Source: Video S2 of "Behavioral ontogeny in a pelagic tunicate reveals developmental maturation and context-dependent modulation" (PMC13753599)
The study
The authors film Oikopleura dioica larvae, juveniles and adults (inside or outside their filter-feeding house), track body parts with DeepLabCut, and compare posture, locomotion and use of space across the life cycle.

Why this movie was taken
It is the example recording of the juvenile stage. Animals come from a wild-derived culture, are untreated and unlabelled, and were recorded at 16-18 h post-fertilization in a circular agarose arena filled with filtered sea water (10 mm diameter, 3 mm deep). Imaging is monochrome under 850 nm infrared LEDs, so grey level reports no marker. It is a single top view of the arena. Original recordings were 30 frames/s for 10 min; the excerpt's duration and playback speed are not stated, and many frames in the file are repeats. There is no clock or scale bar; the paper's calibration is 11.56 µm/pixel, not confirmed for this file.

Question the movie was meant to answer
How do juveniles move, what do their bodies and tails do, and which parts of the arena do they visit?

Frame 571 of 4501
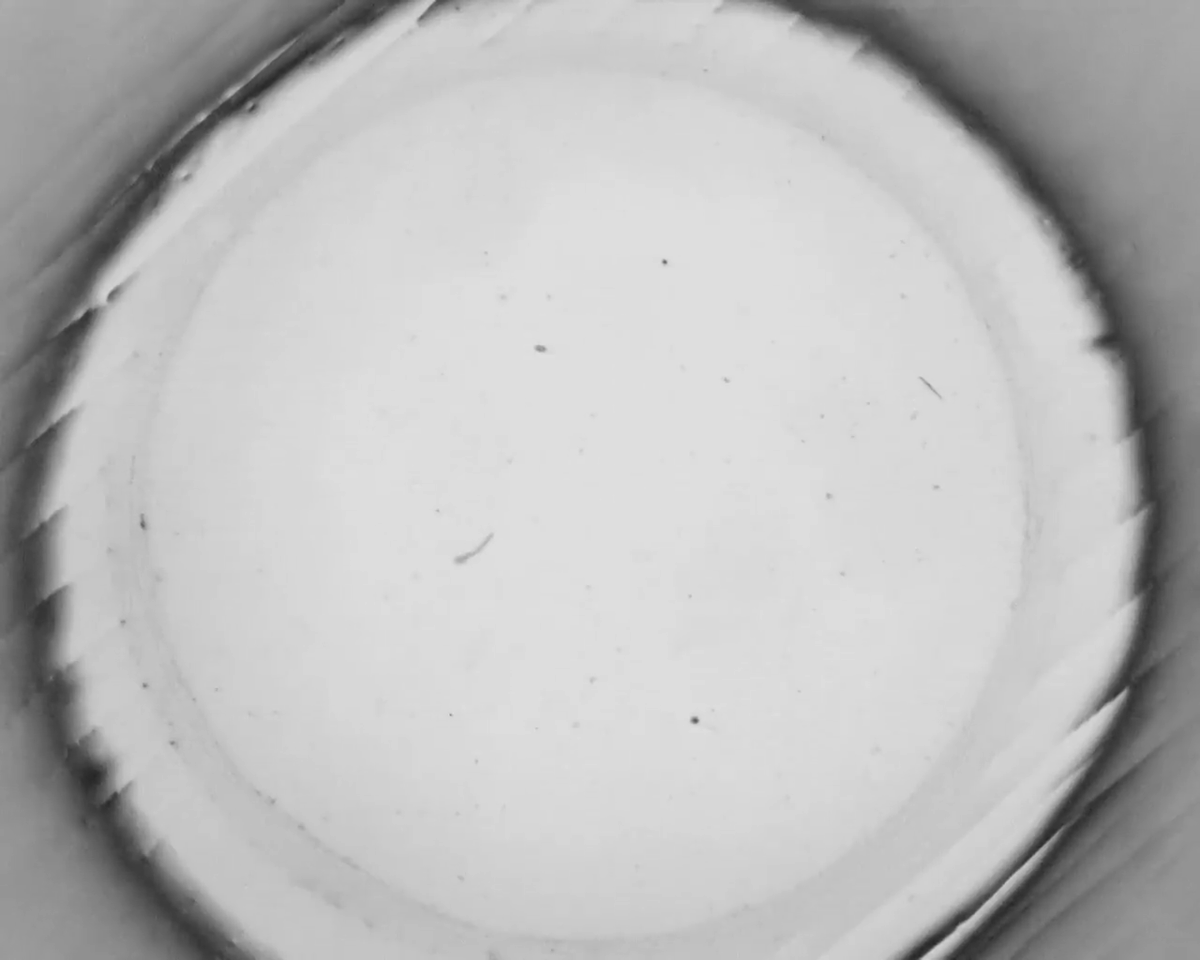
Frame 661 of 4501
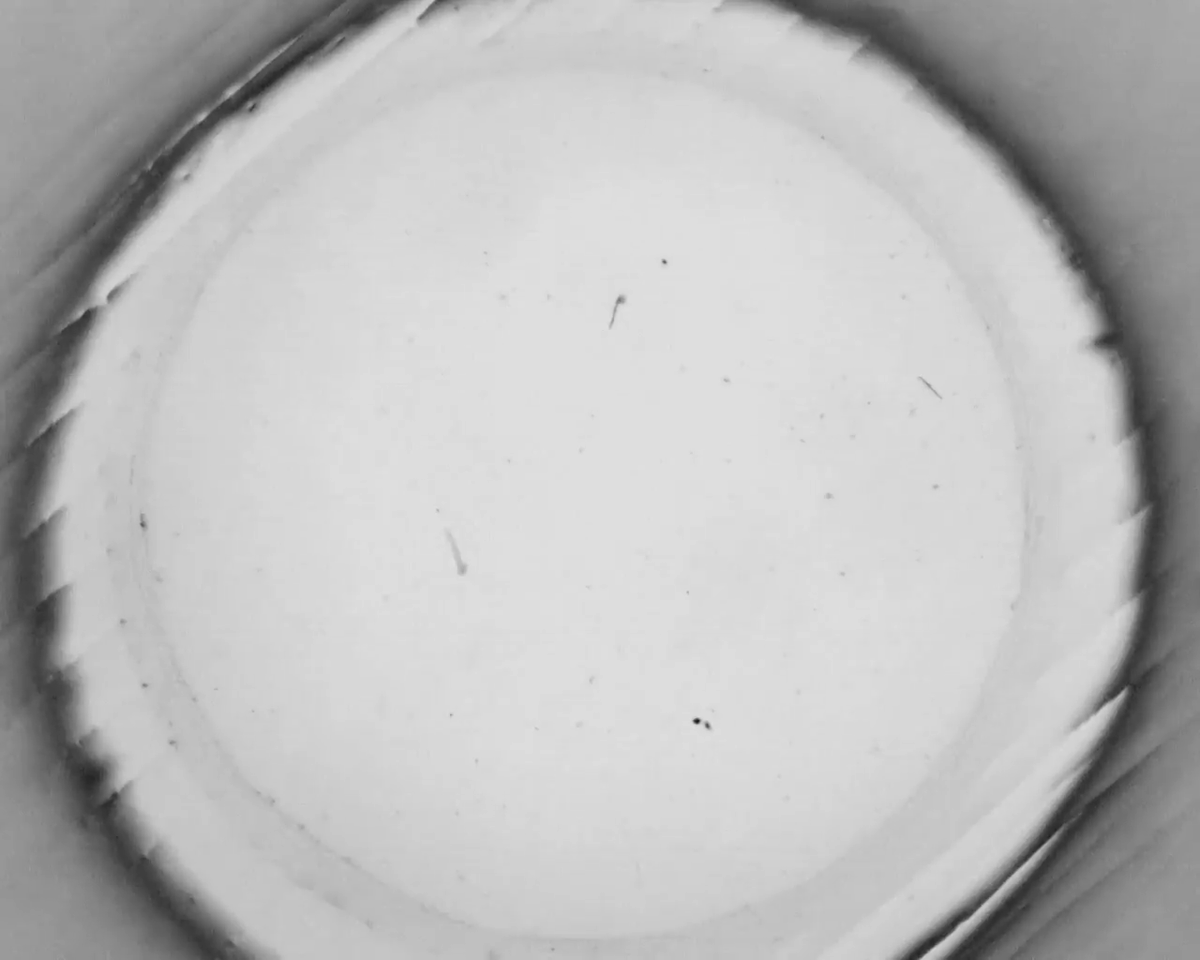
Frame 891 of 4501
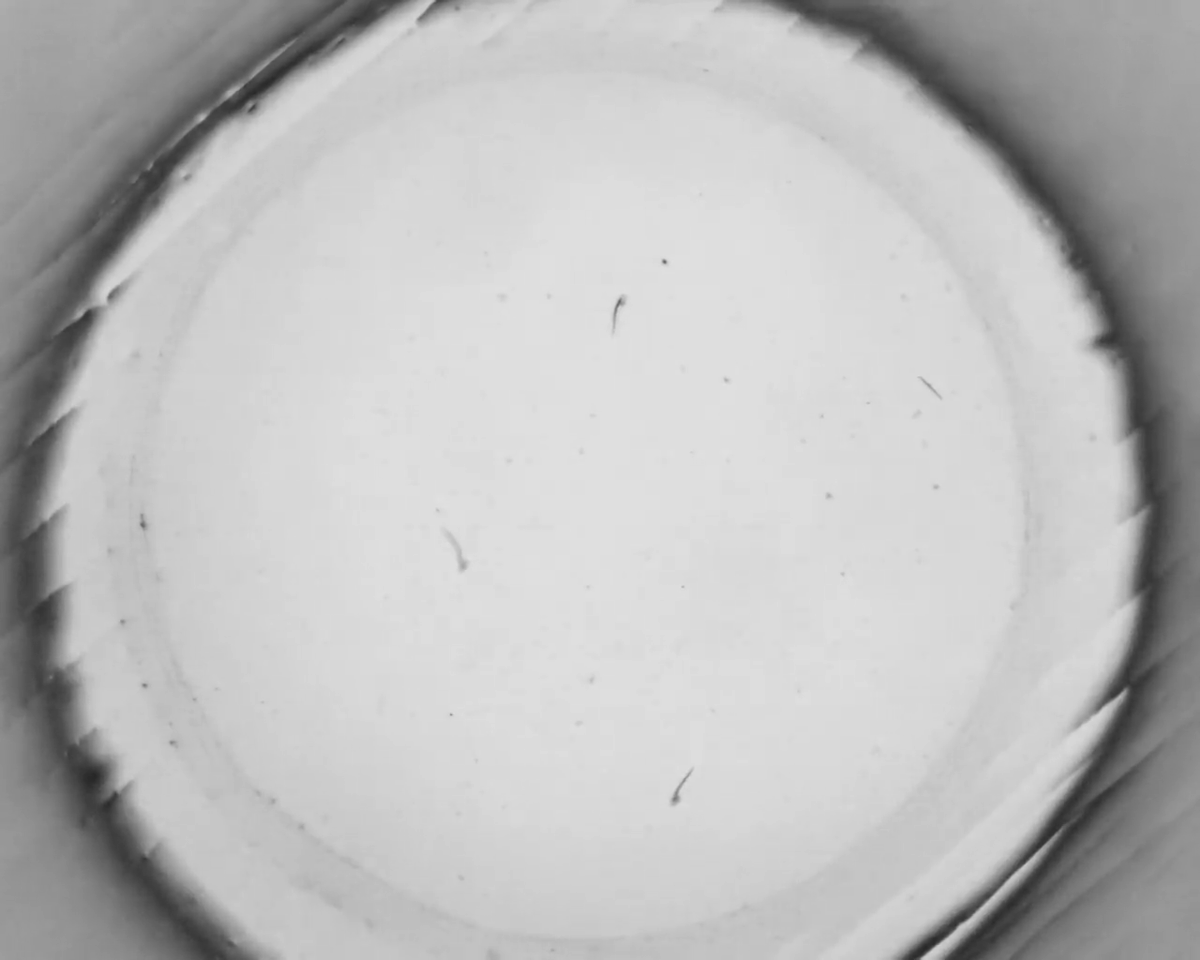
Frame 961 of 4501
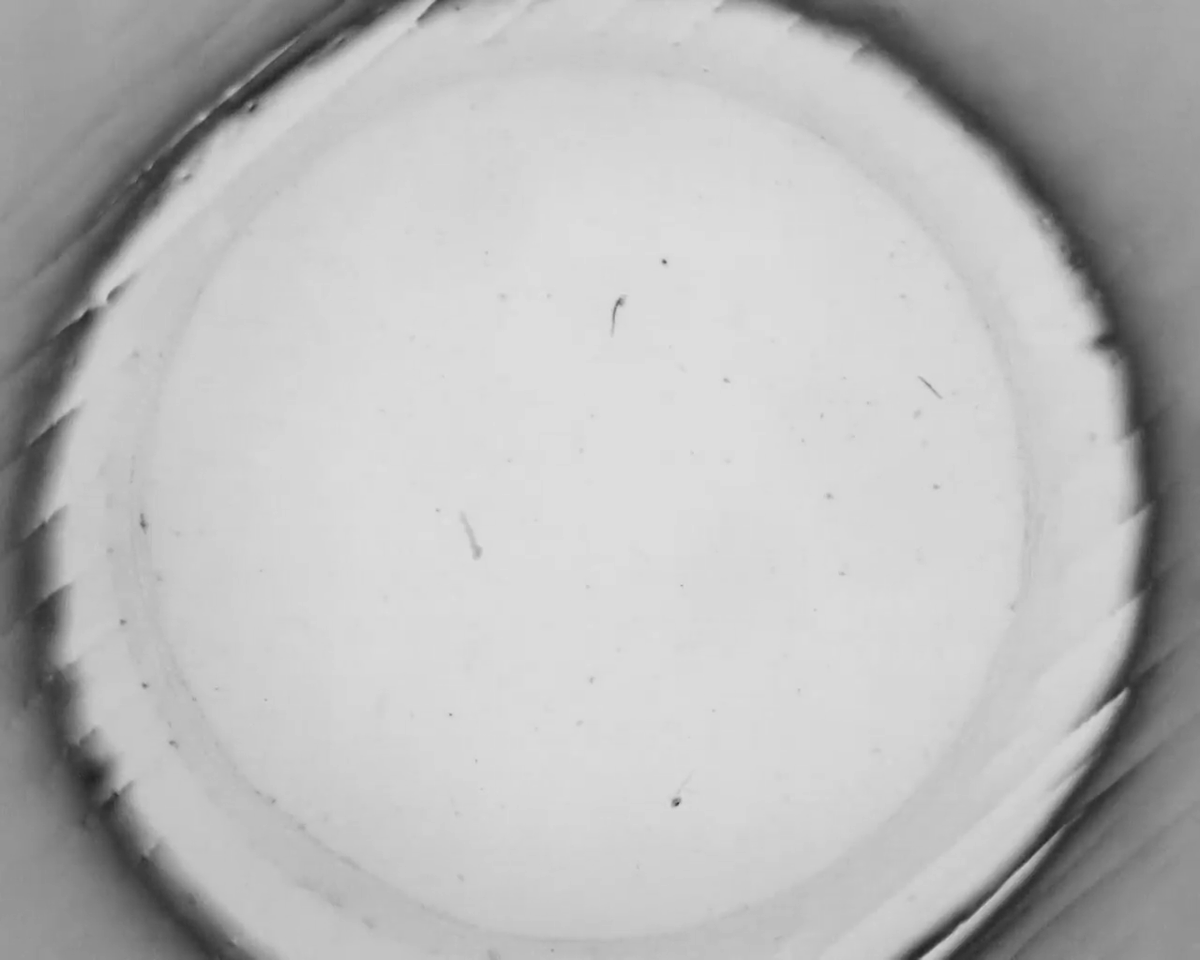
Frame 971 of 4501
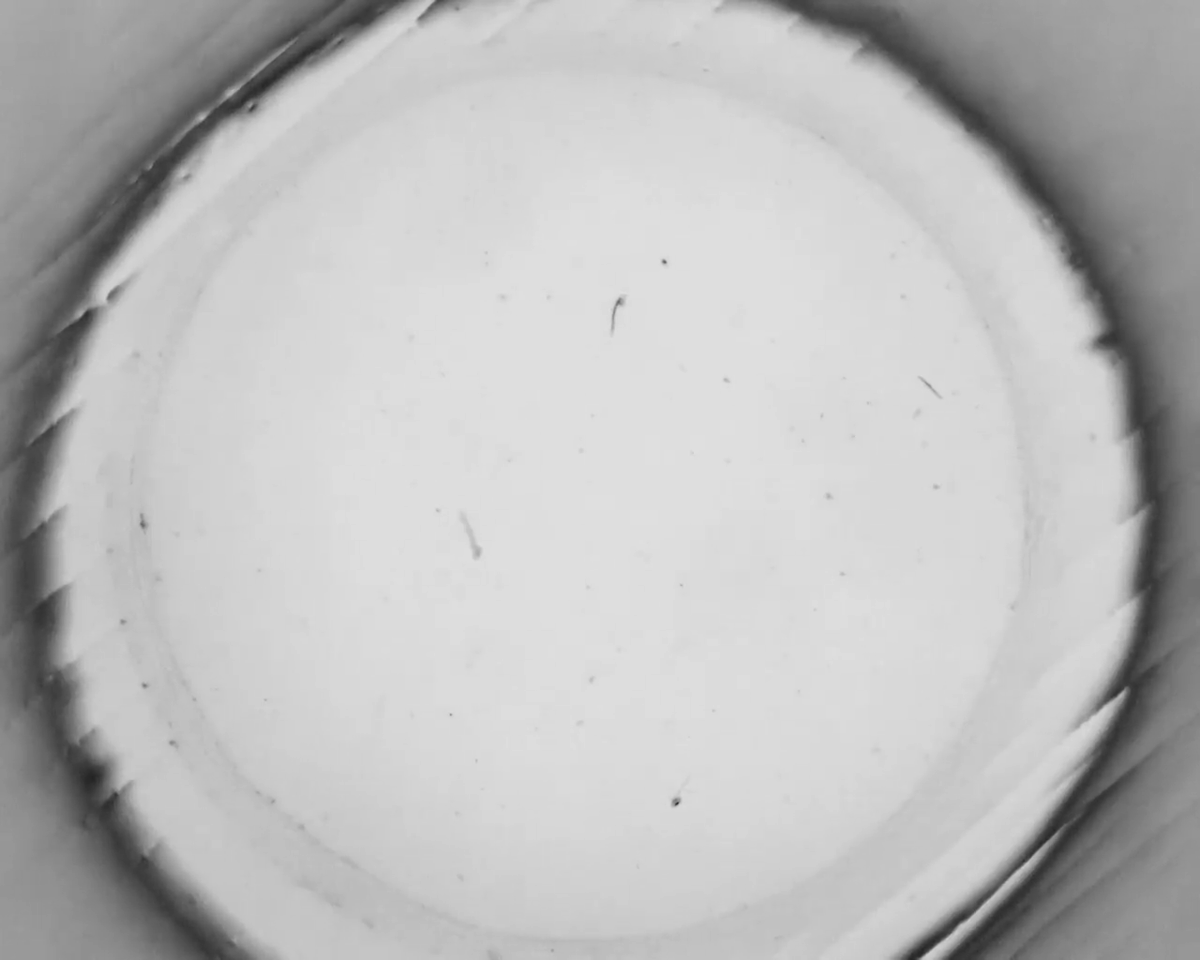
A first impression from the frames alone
Swimming bouts recur at near-regular intervals, as if paced by a slow internal clock. Frames: combining the logged bouts with position changes between contact-sheet frames puts this animal's 17 bouts near 73, 340, 601, 930, 1150, 1385, 1610, 1857, 2058, 2250, 2510, 2661, 2931, 3150, 3665, 3920 and 4310. Several are only bracketed to within about 65 frames. Intervals up to about 3150 mostly fall between 150 and 330 frames, with no very short or very long gaps. A memoryless trigger would be expected to give more of both. Inference: a slow neural oscillator, or an accumulate-and-fire or recovery process, may set when the tail motor is released. Unknown playback speed prevents conversion to seconds.

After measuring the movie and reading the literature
Near-regular swim timing in young Oikopleura
In one movie three young Oikopleura swam in short bouts separated by near-regular rests, each with its own average interval, and the long rests measured in a larval movie were also of similar length, but what times them was not tested.

Young Oikopleura in this movie rest, swim briefly and rest again at near-regular intervals. The flagged juvenile made 17 bouts, all 17 of the reader's. Fifteen of its 16 intervals lie between 168 and 376 frames and one is 512; mean 264, CV 0.32. The long gap is a real rest.

What fails or is missing comes first. A random trigger with a 100-frame dead time is not rejected in this animal (p = 0.07), nor in the other two juveniles unless bouts within 120 frames are merged (p 0.31 and 0.08 unmerged; 0.0012 and 0.0003 merged). A shifted exponential has the lower AIC in 2 of 3. There is no depth view, neural recording or manipulation.

What supports regularity: all three moving juveniles have preferred intervals (means 264, 340, 406), two of them only after merging. In the larval movie, 69 of 70 verified rests last at least 240 frames, with median 472 and CV 0.15 (0.18 for all 70), and the hazard of leaving rises from 0/69 to 26/29 before the last few rests. This is narrower than it sounds: 192 of 262 candidates failed the check, and rests under 96 frames were excluded and never tested. The filter did find juvenile rests of 136 frames. In 39 linked pairs, consecutive larval rests agree (r = 0.68), but identities were not checked by eye and pairs are not independent; juvenile intervals show no such agreement (r 0.00, 0.21, -0.41).

A shared outside rhythm is unlikely: 0 of 3 juvenile pairs are synchronised and larval departures are not clustered. A fixed-phase clock is not supported in any of 3 juveniles, with low power. I therefore favour timing that restarts at each bout. Whether it is a neural timer, muscle recovery or a reflex to sinking is untested.

The source paper gives episodic swimming and state dwell times, but no interval regularity in the passages read. I saw only Fig. S8; Fig. 5H-I and the other supplementary pages remain unseen, with no calls left. The nearest paper opened, on Ciona motor neurons, already shows constant-interval pacing of tail movement. What is left is an appendicularian case in free swimming. Kreneisz and Glover, unread, may already contain it.

Decisive next: bout intervals from the authors' tracks of 159 larvae and 100 juveniles, with side-view filming to test sinking.

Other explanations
1. Random trigger plus refractory period. For juveniles this stays open: p = 0.07 in A, 0.31 and 0.08 in U and L unmerged, and lower AIC for a shifted exponential in 2 of 3. Against: merged U and L (p 0.0012, 0.0003) and the rising larval hazard. About 0.15.
2. Sink-and-swim or substrate reflex: bout triggered after a fixed fall. Rests are nearly still in x-y; depth is unseen and focus was not measured. Not excluded. About 0.15.
3. Shared external stimulus: different juvenile means, 0 of 3 pairs synchronised, larval departures not clustered. About 0.03.
4. Encoding or selection artefact. Clips other7 and other8 show whole-frame peaks about every 48 frames, probably encoder keyframes (inference). They cannot move animals, and A's displacement is visible in frames, but the main file was not tested for them. Repeats within 8 frames cannot be seen. For larvae, the 96-frame floor and the 192 rejected candidates could narrow the distribution. About 0.07.
5. The 512-frame gap overlaps field jitter: one event, untestable.

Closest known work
Nearest opened: PMC9880257. Ciona MN2 motor neurons oscillate at constant intervals in larval phases (e.g. 55 s, then 85 s) and set the rhythm of tail movement; it cites Hara 2022 (bursts about every 20 s from the trunk-tail junction) and Akahoshi 2021 (about 80 s), which I did not open. Same: slow regular pacing of tail bouts in a tunicate. Left as new: intervals in freely swimming appendicularian juveniles and larvae, behaviour only, mechanism unknown.
PMC7596717 (opened): periodic calcium transients in the Ciona motor ganglion; not Oikopleura.
PMC10688231 (abstract only): Oikopleura tail kinematics, not bout timing.
Kreneisz and Glover (ref. 32 of the source): not found by search, not read; may already report episode intervals in O. dioica.

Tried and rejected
Threshold 1200 on motion energy counted jitter as bouts (A: CV 0.40, U 0.55, L 0.73); replaced by 5500 and 8000. At 5500 a false A bout appears at 3401, rejected by viewing. Raw larval segments (CV 1.72) were not used; I attribute the excess to fragments and debris, but checked only ten long segments by eye (most are resting larvae, at least one is static debris). Merging gap (120) and darkness ratio (0.35) were each set once; only 24 vs 120 was compared for merging. Cross-animal coupling failed the shift test. Bout length does not predict the next interval in A (r = -0.16); serial correlations are 0.00, 0.21 and -0.41, so juveniles do not show the larval agreement between consecutive rests. The automatic rest filter recovered 27 of 41 complete segments in the main movie. A fourth elongated object at the right gave only weak late signals and was not counted. Seconds were not assigned: 4501 frames would fit 10 min at 4x or 150 s in real time.

